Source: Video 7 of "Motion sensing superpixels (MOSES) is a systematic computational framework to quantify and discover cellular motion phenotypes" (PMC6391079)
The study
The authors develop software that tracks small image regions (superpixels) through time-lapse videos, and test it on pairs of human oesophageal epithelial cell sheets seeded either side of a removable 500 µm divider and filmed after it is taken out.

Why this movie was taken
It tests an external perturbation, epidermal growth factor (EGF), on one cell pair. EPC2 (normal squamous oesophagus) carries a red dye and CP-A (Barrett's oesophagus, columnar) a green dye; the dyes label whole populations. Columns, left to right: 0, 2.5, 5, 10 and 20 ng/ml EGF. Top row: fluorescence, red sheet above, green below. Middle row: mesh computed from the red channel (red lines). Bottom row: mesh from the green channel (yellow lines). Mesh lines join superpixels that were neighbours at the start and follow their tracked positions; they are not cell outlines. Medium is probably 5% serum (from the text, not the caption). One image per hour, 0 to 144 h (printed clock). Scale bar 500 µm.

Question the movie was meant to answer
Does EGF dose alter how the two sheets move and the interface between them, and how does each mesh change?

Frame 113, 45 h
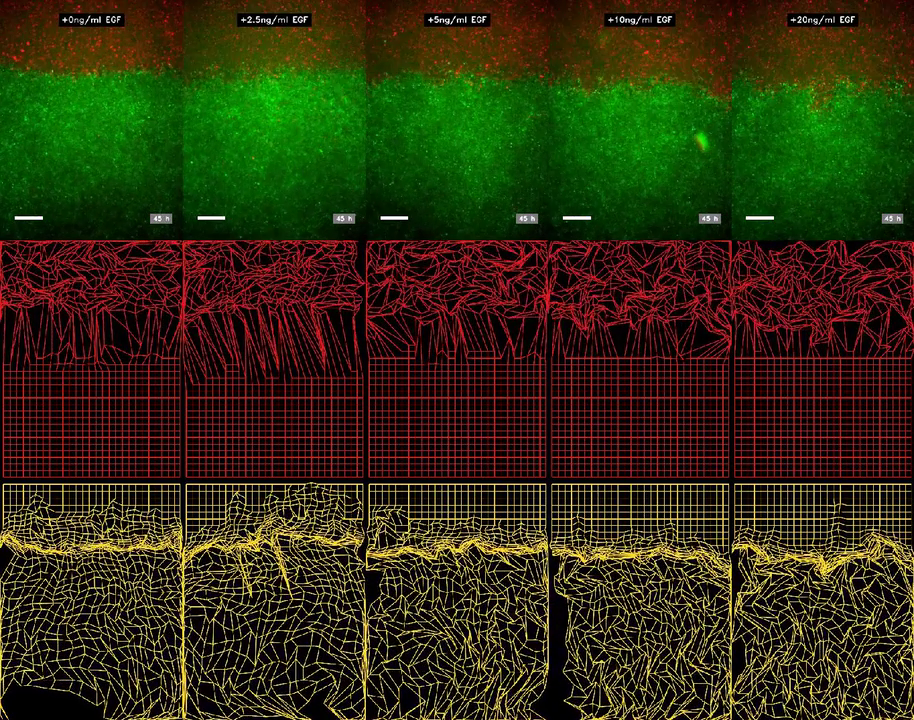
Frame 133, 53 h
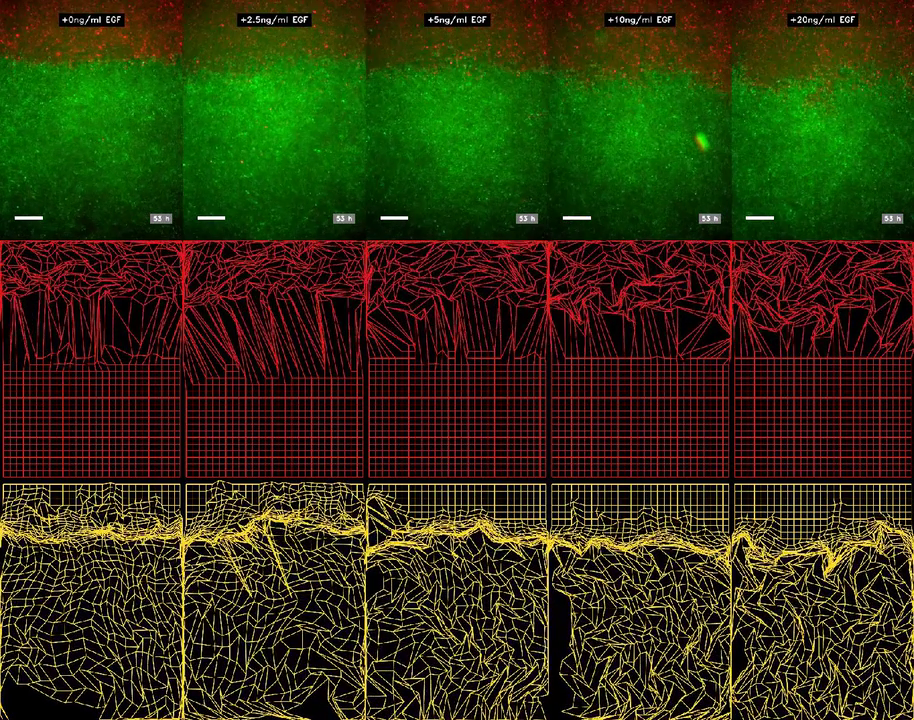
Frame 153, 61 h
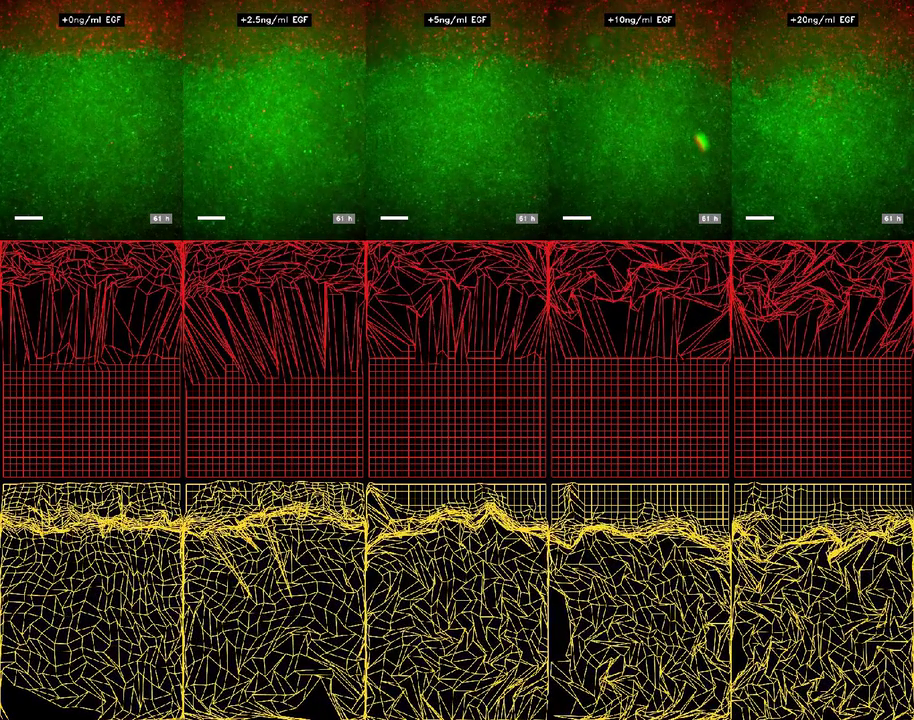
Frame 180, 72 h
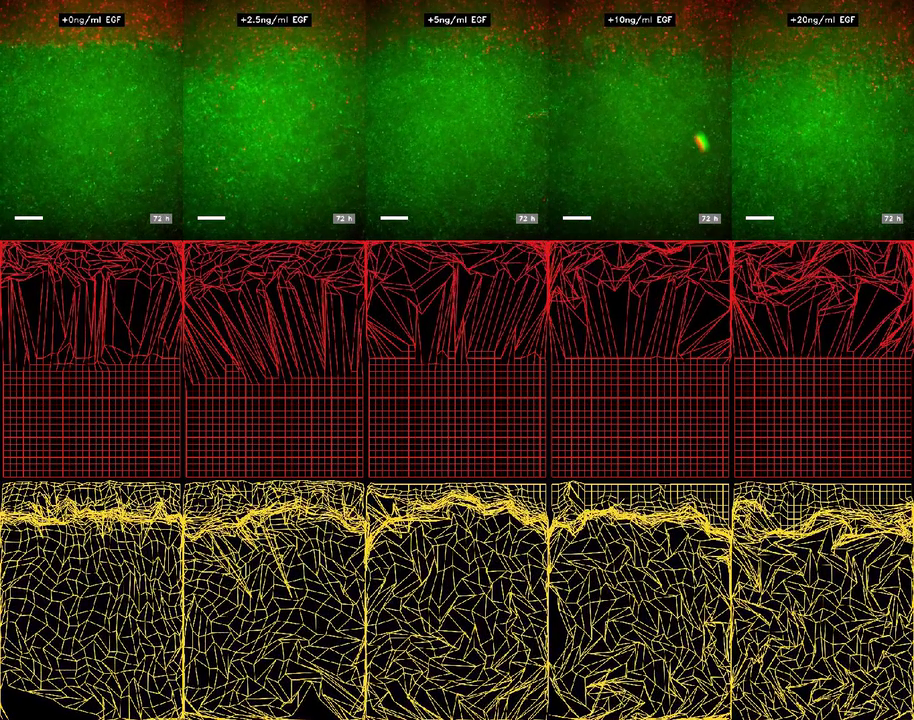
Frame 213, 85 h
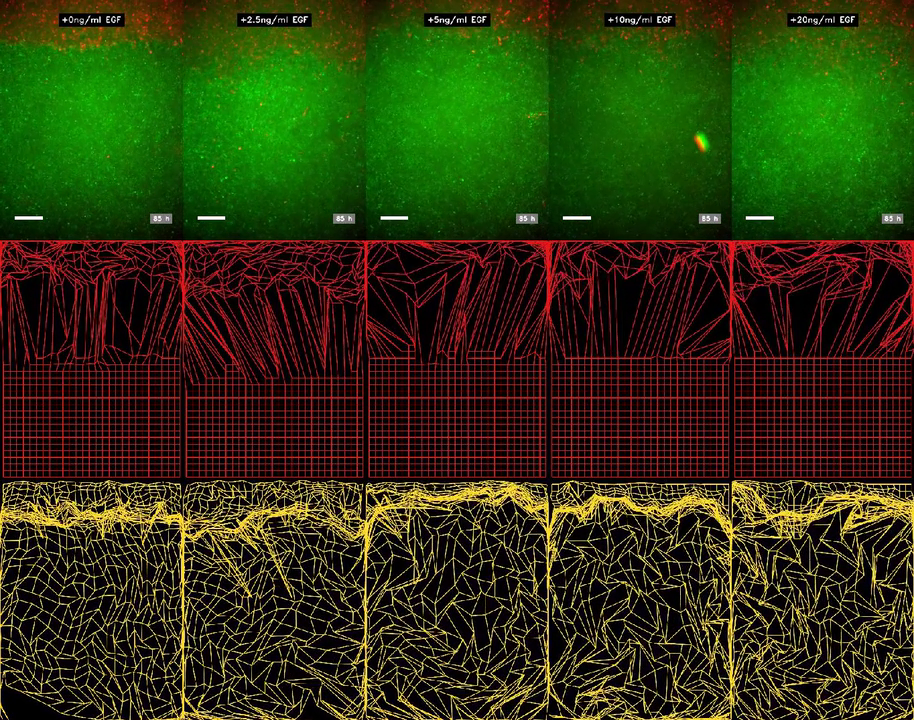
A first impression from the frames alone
CP-A turns round from the rear while its front still pushes into EPC2. Seen (displacement estimates in my notes): at 0 and 2.5 ng/ml CP-A first moves as a body toward EPC2. The rear slows by about 45 h and then flows away from EPC2. The zone of reversal reaches closer to the interface by 61 h, while the front still advances. One sheet therefore holds two opposed streams for many hours before both die away. Established: migrating epithelia carry velocity and stress waves, usually starting at the free edge. Inference: a turnaround starting at the rear suggests pressure from growth, elastic recoil of a sheet stretched earlier, or a polarity wave reflected from the unseen rear margin. Reversal spreading forward before the untreated front stops suggests it may set the time of arrest.

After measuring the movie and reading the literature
Barrett's sheet turns back while its front advances
After marching as a body towards its neighbour, the deep part of a Barrett's cell sheet turned and flowed the other way while the front still advanced, probably because the cells were seeded as a small island with open space behind it too.

What could not be tested comes first. The outer edge of the sheets is never in view, and no movie varies sheet length, blocks division or measures force. The cause is therefore inferred.

The observation itself is real in both named wells (2 of 2). Untreated CP-A moves as a body towards EPC2 at about 30 um/h. From about 41 h its deep part turns and reaches nearly 19 um/h the other way at 58 h, while cells near the interface still advance. The turning line runs forward at 65 um/h, or 72 um/h at 2.5 ng/ml. Opposed flows in one frame cannot be stage drift, and the authors' kymograph of the same wells shows the backward zone. Reversal is also clear, but later, at 10 ng/ml, weak at 5 and not counted at 20. With one well per dose, no dose law follows.

Some reversal occurs in 4 of 4 wells without EGF in 5% serum, weakly in one, and in 0 of 1 serum-free EPC2:CP-A well. The rear-first order is less general: outside Video 7 it is clear in 1 of 3 CP-A sheets of Video 6, and in EPC2:CP-A there the inner zone turned first.

The first reader did not know how the cells were seeded. A small two-chamber insert stood in a larger well, so each sheet should have a second free edge. In 2 of 3 CP-A sheets of Video 6 the outermost strip moved away from the gap early, while inner cells moved towards it. In the third it first moved towards the gap, and in one of the two it briefly turned inward at 30-36 h. The Video 7 sheet stretches during reversal, which argues against simple recoil. Spreading of an island from a moving divide is the best explanation, about 0.65. A reflected wave is not excluded, and growth pressure cannot be separated from pulling by the outer edge.

The proposed link to front arrest fails in 2 of 4 wells: CP-A:CP-A stops before reversal arrives, and in Video 6 EPC2:CP-A the divide stays well behind an interface that is still moving.

The paper plots the flow in Fig 4B; the passages read do not discuss it. Fig 4 supplement 2, the serum-free version, was not opened. A study of colliding islands describes a moving centre of expansion and reversal. What remains is rear-first reversal of the displacing sheet, in two wells: a new case of a known kind.

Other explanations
Reflected polarity or velocity wave from the rear: the 65-72 um/h line in 2 wells fits; early outward flow in 2 of 3 Video 6 sheets needs no reflection. The brief inward turn at 30-36 h could be a wave. Sheet length was not varied. Not excluded, about 0.15.
Growth pressure: fits the expansion, overlaps with the island explanation; the authors' counts give no direct division data. Cannot be separated from pulling by a free edge.
Simple elastic recoil: should shorten the sheet; strain rate is slightly negative at 10-20 h but positive at 30-70 h in 2 of 2 wells. About 0.07.
Drift, focus or edge tracking as main cause: about 0.03; opposed flows, and agreement with Fig 4B.
Reversal sets front arrest: timing coincides in 2 of 4 wells examined (0 and 2.5 ng/ml) and fails in 2. In CP-A:CP-A the interface stops by 24 h while x=99 still moves forward at 30-36 h. In Video 6 EPC2:CP-A the zero line stays near x=146-158 at 48-72 h while the interface moves on from x=111 to 79-87.

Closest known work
Nearest, PMC9276766 (opened): colliding rectangular MDCK islands reverse soon after collision; convergent flow becomes divergent; a 'center of expansion' starts at the centroid of the wider or denser tissue and shifts towards that of the fused pair. Same: a moving divide. Different: here an unlike oesophageal pair with EGF; in their unlike MCF10A/MCF7 pair the displaced sheet reverses from the boundary, whereas here the displacing sheet reverses from the rear, seen in 2 wells.
PMC5990758 (opened): waves run backward from one front; different origin.
PMC7498264 (abstract only): internal patterns in freely expanding islands.
PMC6391079: source, opened.
Left as new: only the rear-first reversal of the displacing sheet in this cell pair.

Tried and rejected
Drift and edge artefact. Simple elastic recoil. Reversal limited to low EGF. Reversal as a general cause of front arrest: fails in 2 of 4 wells. My own earlier statement that the outer strip moves out early in all CP-A sheets of Video 6: it holds in 2 of 3. A 2-h step saturated on fast motion and was replaced by 1 h. The outer margin was not visible in frames viewed.

